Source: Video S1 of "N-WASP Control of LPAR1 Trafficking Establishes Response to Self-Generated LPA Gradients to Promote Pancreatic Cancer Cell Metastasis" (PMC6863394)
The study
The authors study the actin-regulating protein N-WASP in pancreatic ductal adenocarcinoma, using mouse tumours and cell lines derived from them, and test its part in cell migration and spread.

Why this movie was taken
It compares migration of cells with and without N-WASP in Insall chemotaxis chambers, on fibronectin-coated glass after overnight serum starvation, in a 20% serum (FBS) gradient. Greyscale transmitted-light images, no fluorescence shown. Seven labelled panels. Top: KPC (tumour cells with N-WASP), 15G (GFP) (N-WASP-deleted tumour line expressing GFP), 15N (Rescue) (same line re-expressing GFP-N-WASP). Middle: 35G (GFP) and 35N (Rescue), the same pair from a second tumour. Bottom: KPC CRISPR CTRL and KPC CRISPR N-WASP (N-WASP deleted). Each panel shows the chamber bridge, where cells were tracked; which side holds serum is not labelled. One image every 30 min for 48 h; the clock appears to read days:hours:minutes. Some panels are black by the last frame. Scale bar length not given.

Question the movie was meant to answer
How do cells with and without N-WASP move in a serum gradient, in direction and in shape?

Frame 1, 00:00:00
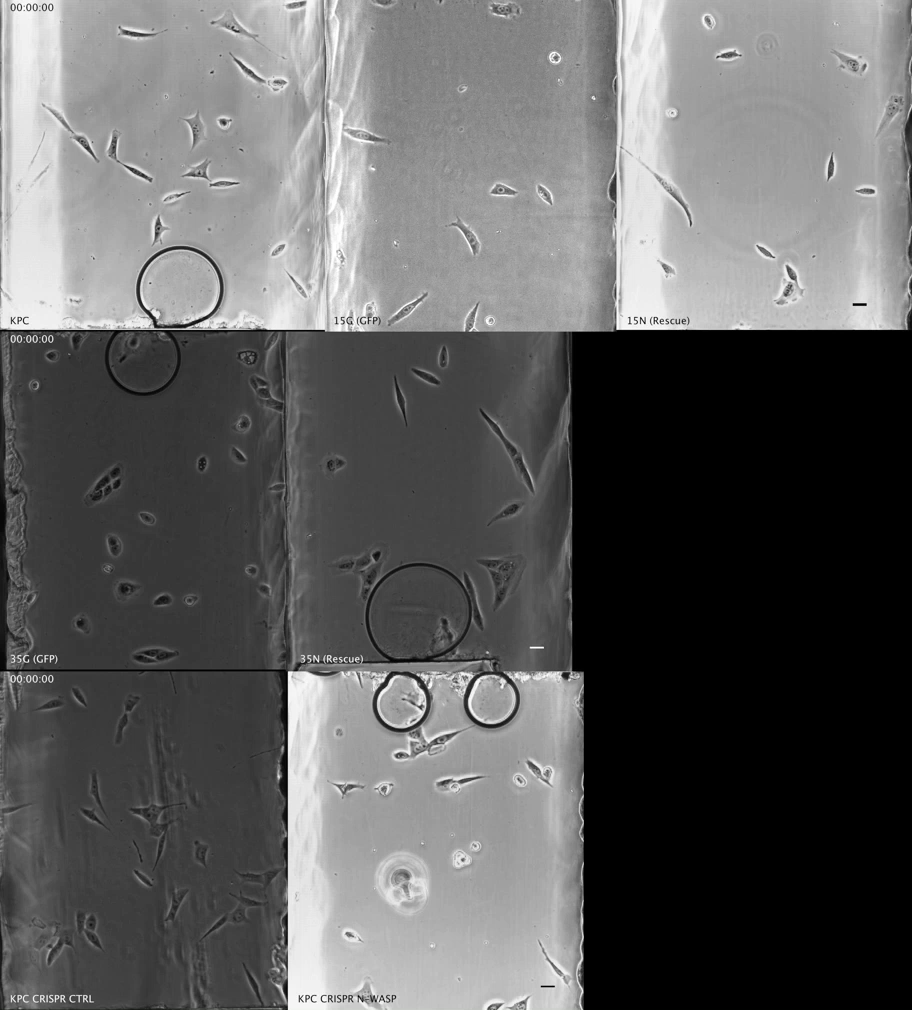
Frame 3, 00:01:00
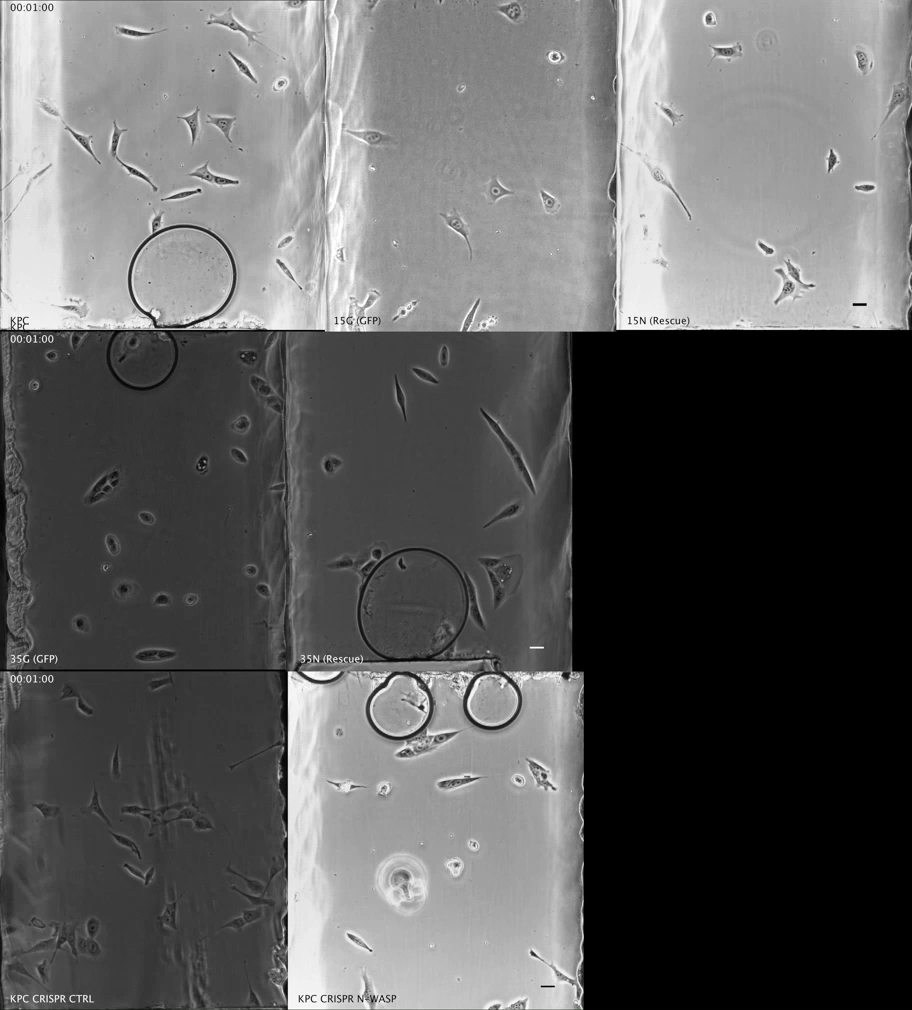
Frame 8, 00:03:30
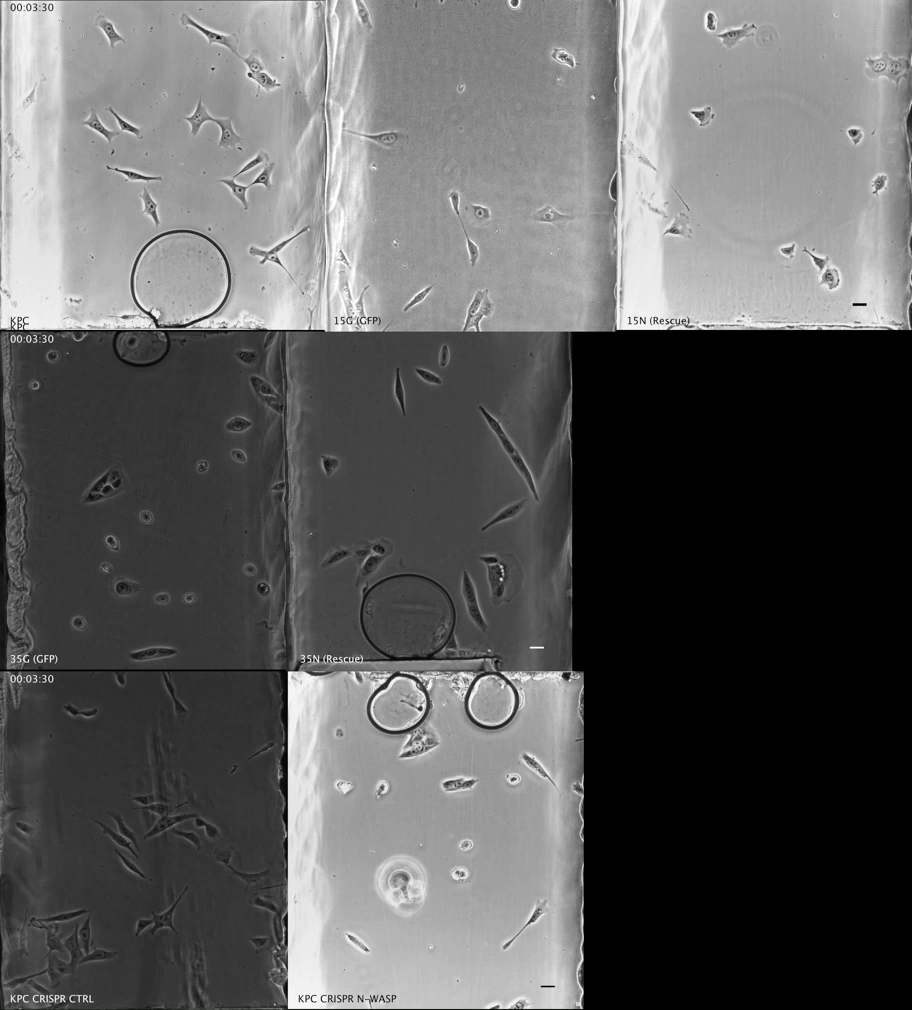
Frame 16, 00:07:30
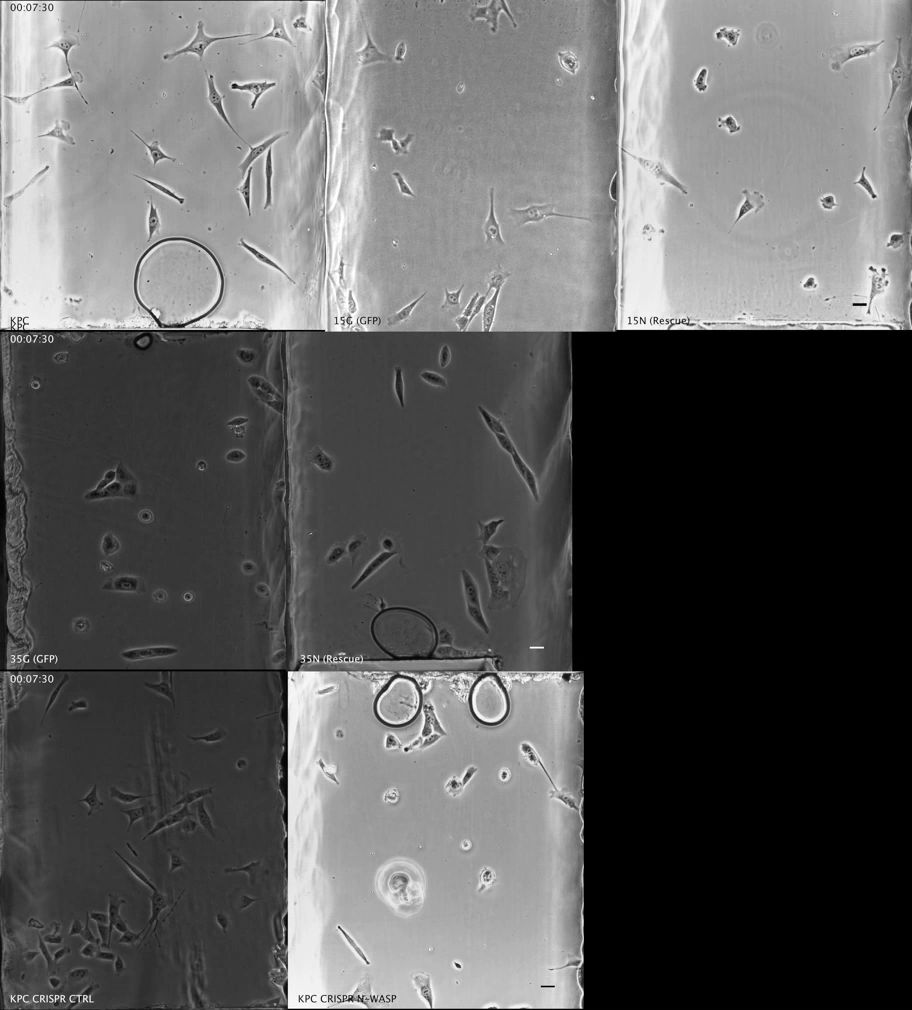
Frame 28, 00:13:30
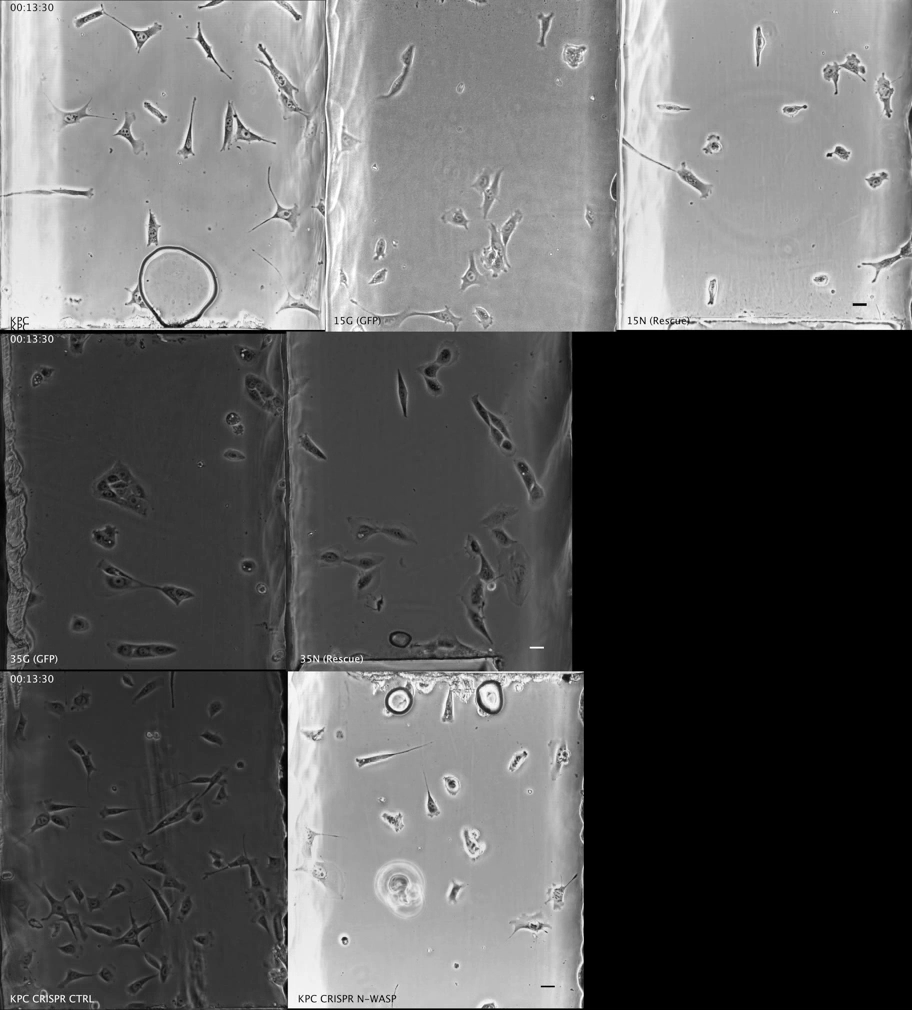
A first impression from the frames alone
KPC cells redistribute to the right edge over two days although instantaneous headings look mixed. KPC cells start spread over the left and middle of the bridge. From about 25:30 they repeatedly bundle at the right edge, and by 44:30-47:30 most lie in a network on the right while much of the left and middle is bare. A weak bias or trapping at the edge could build this up without any obvious common heading. CRISPR N-WASP cells instead gather in the middle and at the upper end. Inference: this may be slow chemotaxis needing N-WASP, but edge retention, division in the group, cell-cell adhesion or entry from the right would give the same picture.

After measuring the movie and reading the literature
Right-side crowding in KPC, mostly not from migration
In one two-day film, pancreatic tumour cells became more numerous on the right of the chamber (probably the serum side), but tracked cells crossed into that side about as often as they left it, so cell division or entry from outside probably built most of the crowd.

The decisive tests were not available: no uniform-serum or reversed gradient in the films opened, and I did not follow lineages, so division and entry from the well stay unseparated.

What is seen, in one KPC panel: cells become dense on the right. Cover in the right third rises from 28 to 53%, while left and middle barely change. By eye the thirds hold about 4, 7 and 8 cells at the start and 5, 9 and 22 at 45 h. The first reader's account needs two corrections: the right was already the fullest third, and the other side did not empty. The share change in this panel alone is not significant (Fisher p=0.26).

Migration does not balance the books. Cells were linked across into the right third 16 times and out 15 times, a net of one, while the third gained about 19 detected bodies. The weak rightward bias (step cosine 0.065) predicts about three. A positive control with added drift shows that the method sees a common movement, recovering about four fifths of it. It can miss fast steps, since 23% of bodies went unlinked, so net inflow could be larger. Culture growth in the paper, about 3.5-fold in 48 h (Fig S3n), is enough to make the rise without net migration. Local division or entry is therefore the best account, about 60%; chemotaxis as main cause about 20%.

The link to N-WASP is not supported by density. Right share rises in 10 of 11 pathway-intact panels and 7 of 11 impaired ones (p=0.24). The N-WASP-deleted 15G panel shows 20 crossings in and 9 out, more one-sided than KPC. KPC with KI16425 does go the other way (0.50 to 0.22), which favours a role for LPA, and the CRISPR N-WASP cells clump in the middle. My links also fail to separate the groups by heading (p=0.90), so they cannot test the paper.

The paper already reports the steering: KPC cosine about 0.15, about 0.03 without N-WASP, serum drawn on the right (Fig 2; Fig S2). A bias that small explains mixed-looking headings. That the movie is oriented like the plots is inferred. Its tracks cover only cells present at the start, so they neither report nor depend on the late density.

Nearest work opened: the Insall chamber paper and the melanoma LPA paper, which show movement up serum gradients. What is left is one panel's budget of arrivals against gain, a caution about reading density as chemotaxis.

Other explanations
1) Slow chemotaxis as the main cause, about 20%. For: small early bias (0.155, first 12 h); paper's KPC cosine about 0.15; KPC+KI16425 loses right share (0.50 to 0.22). Against: net crossing +1; 7 of 11 impaired panels also gain; in 15G (no N-WASP) crossings are 20 in, 9 out, more one-sided than KPC.
2) Edge trapping as main cause, about 10%. For: cells dwell at the right optical zone. Against: trapping should still show net inward crossing; exit at the far edge was not measured.
3) Chance or starting layout, about 10% for this panel (Fisher p=0.26). Against: all three KPC control panels rise.
4) Cell-cell adhesion alone: explains bundles and the central CRISPR N-WASP clump, not a gain in number. Low.
5) Drift, bubble or lighting: rejected for KPC (bubble masked, drift small, cells visible).

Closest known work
PMC6863394 (source, opened by passages): same cells and movie; chemotaxis to serum needing N-WASP and LPAR1. Differs: tracks, not density.
PMC4196730 (passages opened): melanoma cells move up serum/self-made LPA gradients, blocked by Ki16425, similar chamber. Differs: cell type, dispersal.
PMC3001854 (opened): Insall chamber, MV3 melanoma cells, FBS drawn on the right, 12 h tracks with a no-gradient control, daughters shown chemotaxing. Differs: shorter, no density or growth budget.
PMC4794234, PMC5665449: search result only, not opened.
Left as new: only the crossing-versus-gain budget in this one KPC panel.

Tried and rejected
First mask was contaminated by bubble, edge optics and labels; replaced. Group comparison of step cosine: 0.071 intact vs 0.050 impaired, p=0.90, so my links do not reproduce the published separation; they pool all cells, newcomers included, while the paper tracked >150 starting cells per experiment by hand. This is not evidence against the paper. Time reversal only flips the sign and validates nothing. Other crossings into the right third (in, out): 15G 20, 9; 15N 14, 8; 35G 2, 1; 35N 6, 9; CTRL 41, 33; CRISPR 15, 18: no clean N-WASP pattern. Contrary panels: 15N siCTRL loses right share (0.47 to 0.29); 15G, 35N+KI16425, 15N siLPAR1 and LPAR1_2 gain it; siSNX18 is visibly crowded on the right at the end although its share is flat (0.44 to 0.43). LPAR1_2 drifts 34 px vertically and mmc6 crops include areas off the bridge, so both are weak.

